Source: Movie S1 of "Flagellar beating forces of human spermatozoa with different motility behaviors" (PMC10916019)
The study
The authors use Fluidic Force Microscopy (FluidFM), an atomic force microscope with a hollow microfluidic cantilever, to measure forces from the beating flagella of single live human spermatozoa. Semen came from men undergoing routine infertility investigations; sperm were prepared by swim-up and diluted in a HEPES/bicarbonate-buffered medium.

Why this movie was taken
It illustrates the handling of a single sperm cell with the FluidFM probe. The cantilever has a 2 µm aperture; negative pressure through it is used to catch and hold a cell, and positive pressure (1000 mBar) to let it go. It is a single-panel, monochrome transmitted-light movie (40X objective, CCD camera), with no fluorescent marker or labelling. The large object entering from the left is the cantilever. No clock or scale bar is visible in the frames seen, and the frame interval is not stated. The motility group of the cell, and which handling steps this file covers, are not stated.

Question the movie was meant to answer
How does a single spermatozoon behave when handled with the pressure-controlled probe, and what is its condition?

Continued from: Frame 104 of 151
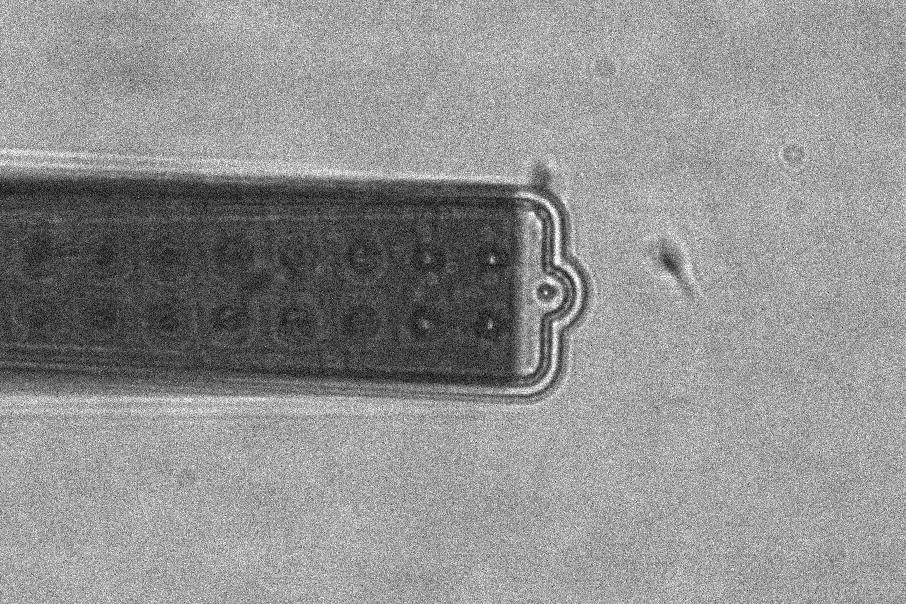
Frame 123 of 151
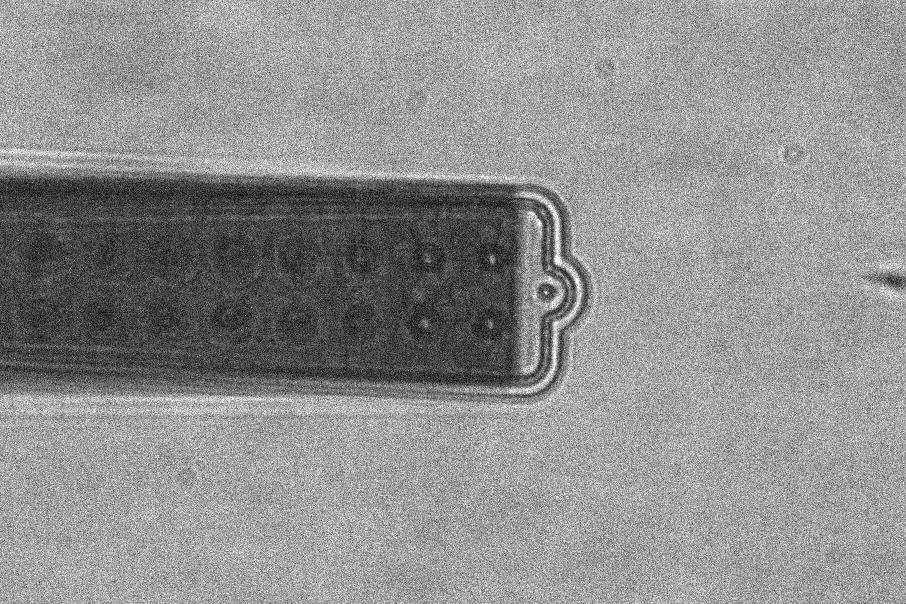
The held spermatozoon is released and leaves head-first, apparently with a working motor. At first it still swings beside the cantilever's corner while the free sperm swims past it. Then, in a single step, the held head jumps by more than 50° to a place ahead of the probe, the neighbour vanishes and the probe itself shifts very slightly, which points to a cut in the recording. The cell seen afterwards sits at the same reach, as a tail-held cell swung to a new angle would, but its identity is probable rather than certain.

This cell stays tethered for about nine frames, faint and tilting, swinging over only about 10°. It then edges outward, jumps about two and a half head lengths in one frame onto the line straight out from the aperture, sharpens, and continues at a steady one and a half head lengths per frame to the edge of the field. Its flagellum trails toward the probe, first nearly straight, then bent to one side.

Positive pressure probably expelled the tail, since the grip had resisted beating throughout. The single long step fits a push from the jet. The steady pace and changing bend afterwards favour swimming, though the cell outpaces the earlier free sperm, which averaged about 0.8–1.1 head lengths per frame, so some outflow may still have helped. The axoneme apparently survived the clamp.

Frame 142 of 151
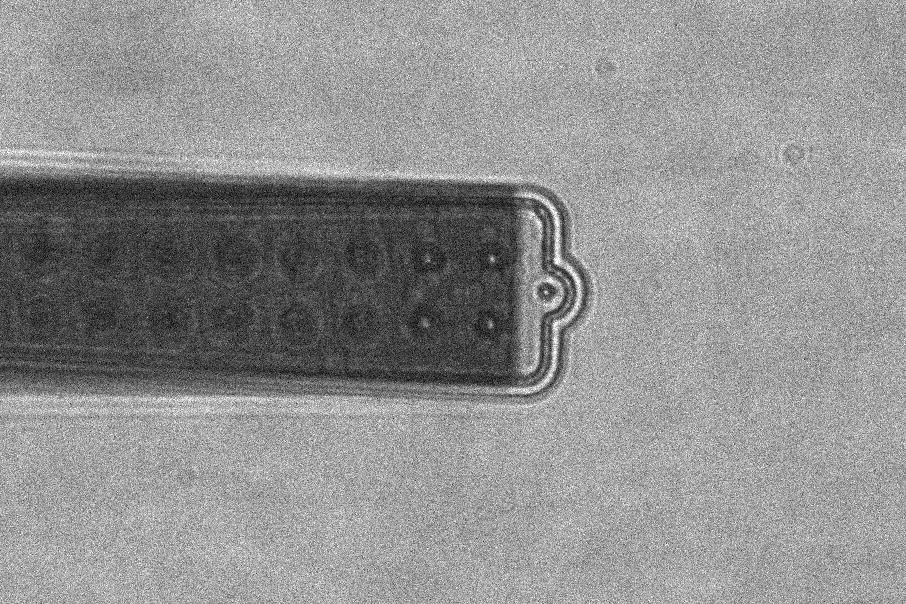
The released spermatozoon does not return, and the probe stays empty, so its release is complete. Its head leaves at the far edge of the field, and the next view shows only a faint flagellum there, slanting differently from the straight line of travel, as a tail carrying a bend would. No head swings near the aperture and no flagellum extends from it. This fits the departing cell being the tethered one. Its departure suggests short-term motor function; longer-term motility, membrane integrity and DNA condition remain untested.

Another cell, almost certainly a free sperm, passes beneath or above the cantilever shaft, far from the aperture, first as a faint dark body within its outline and then as a broad, dark head with a pale rim. It swims away from the shaft at about 1.3 head lengths per frame, its head changing shape as it tilts or rolls, and leaves the field within a few frames, its thin flagellum showing at the edge just behind it. This is faster than the earlier free sperm and not far below the released cell's steady pace, so that pace is plausible for swimming alone.

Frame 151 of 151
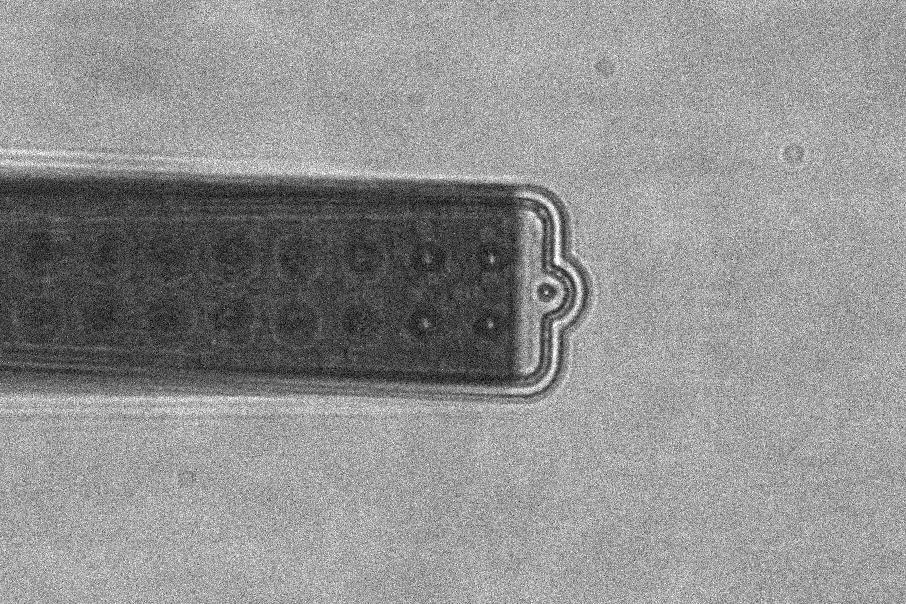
No spermatozoon visibly acts here: the released cell stays away, no other sperm enters, and the aperture shows neither a head nor a tethered flagellum through the end of the movie. The free sperm that crossed beside the shaft has left no trace. The round bodies keep exactly their places, without even the small random jitter expected of suspended particles, so they are probably stuck debris or other fixed specks and cannot show whether fluid still flows from the probe.

The empty aperture adds little about the released cell's condition. The case that it survived handling rests on what came before: probable sustained beating against the tail grip, then departure head-first at a steady pace with a flagellum that changed its bend. Together these suggest that its axoneme and ATP supply still worked just after release, although the jet probably gave it an initial push. How long that motility lasted, and whether the clamped stretch of flagellum suffered subtler membrane damage, cannot be judged from this movie.

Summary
A human sperm swims because axonemal dyneins burn ATP to slide microtubule doublets, which bends the flagellum against the fluid. Here suction at the 2 µm aperture opposes that motor. No frame interval is given, so times are frame numbers. From the first frames the cell was probably tethered by its flagellum, its head three to four head lengths from the aperture. It slowly pivoted around this anchor, from about 16° off the probe's axis in frame 1 to nearly 80° by frame 39, and then swung beside the cantilever's corner through arcs of about 30–40° without further drift until frame 109, turning between blurred (frames 77, 98) and sharp (frame 101). The steady reach means the grip held while the free flagellum, probably including the midpiece, kept bending. Untethered sperm crossed the field meanwhile, two of them visible in frame 98. Between frames 109 and 110 the recording was almost certainly cut. A cell held ahead of the probe, probably the same one, then left head-first: about two and a half head lengths in one frame (119–120), then a steady one and a half per frame. Another free sperm crossed beside the shaft (frames 129–137), and the aperture stayed empty to frame 151.

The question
The movie answers this partly. The held sperm kept swinging around its anchor without visibly slipping (frames 1–109), with its proximal flagellum seen running back toward the aperture at frame 67. At release the single long step suggests a push from the pressure jet. The steady pace and changing flagellar bend afterwards favour swimming, although the cell was faster than most free sperm here (about 0.8–1.3 head lengths per frame), so outflow may have contributed. The round bodies cannot settle this, because they look fixed in place. The cell was therefore alive and motile while held, and probably just after release. Capture is not shown, pressure changes are not visible, and the cut makes identity probable only. Beat frequency, force, motility group, membrane integrity and lasting motility cannot be judged.

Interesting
First, the held head turned repeatedly between narrow and broad, and sharp and blurred, while the cantilever stayed crisp, and in some frames (76, 78, 97, 98) it appeared doubled, as if it had travelled between two positions during one exposure. The beat is probably three-dimensional even when tethered, and fast compared with the frames, so a cantilever sensing mainly one direction could miss part of the force. I am fairly confident of movement in depth, less so of rolling. High-speed multi-plane imaging with simultaneous force recording would test it.

Second, the tethered cell pivoted steadily, by a little over 1° per frame, for about 40 frames and then stopped beside the corner. Head-tethered human sperm also rotate around their anchor, at a rate set by a second harmonic that makes the beat asymmetric (PMC5680276), so an asymmetric beat probably drove the turn, and contact with the probe or a balance of forces may have ended it. I am confident of the pivot, but only moderately so of its cause. Tracking waveform and head angle at varied suction and probe height would separate these.

Third, a free sperm passed about three head lengths from the aperture without evident capture (frames 98–104). Suction may act only very locally. My confidence is moderate, since its depth is unknown. Tracer beads at several depths and pressures would map the flow.

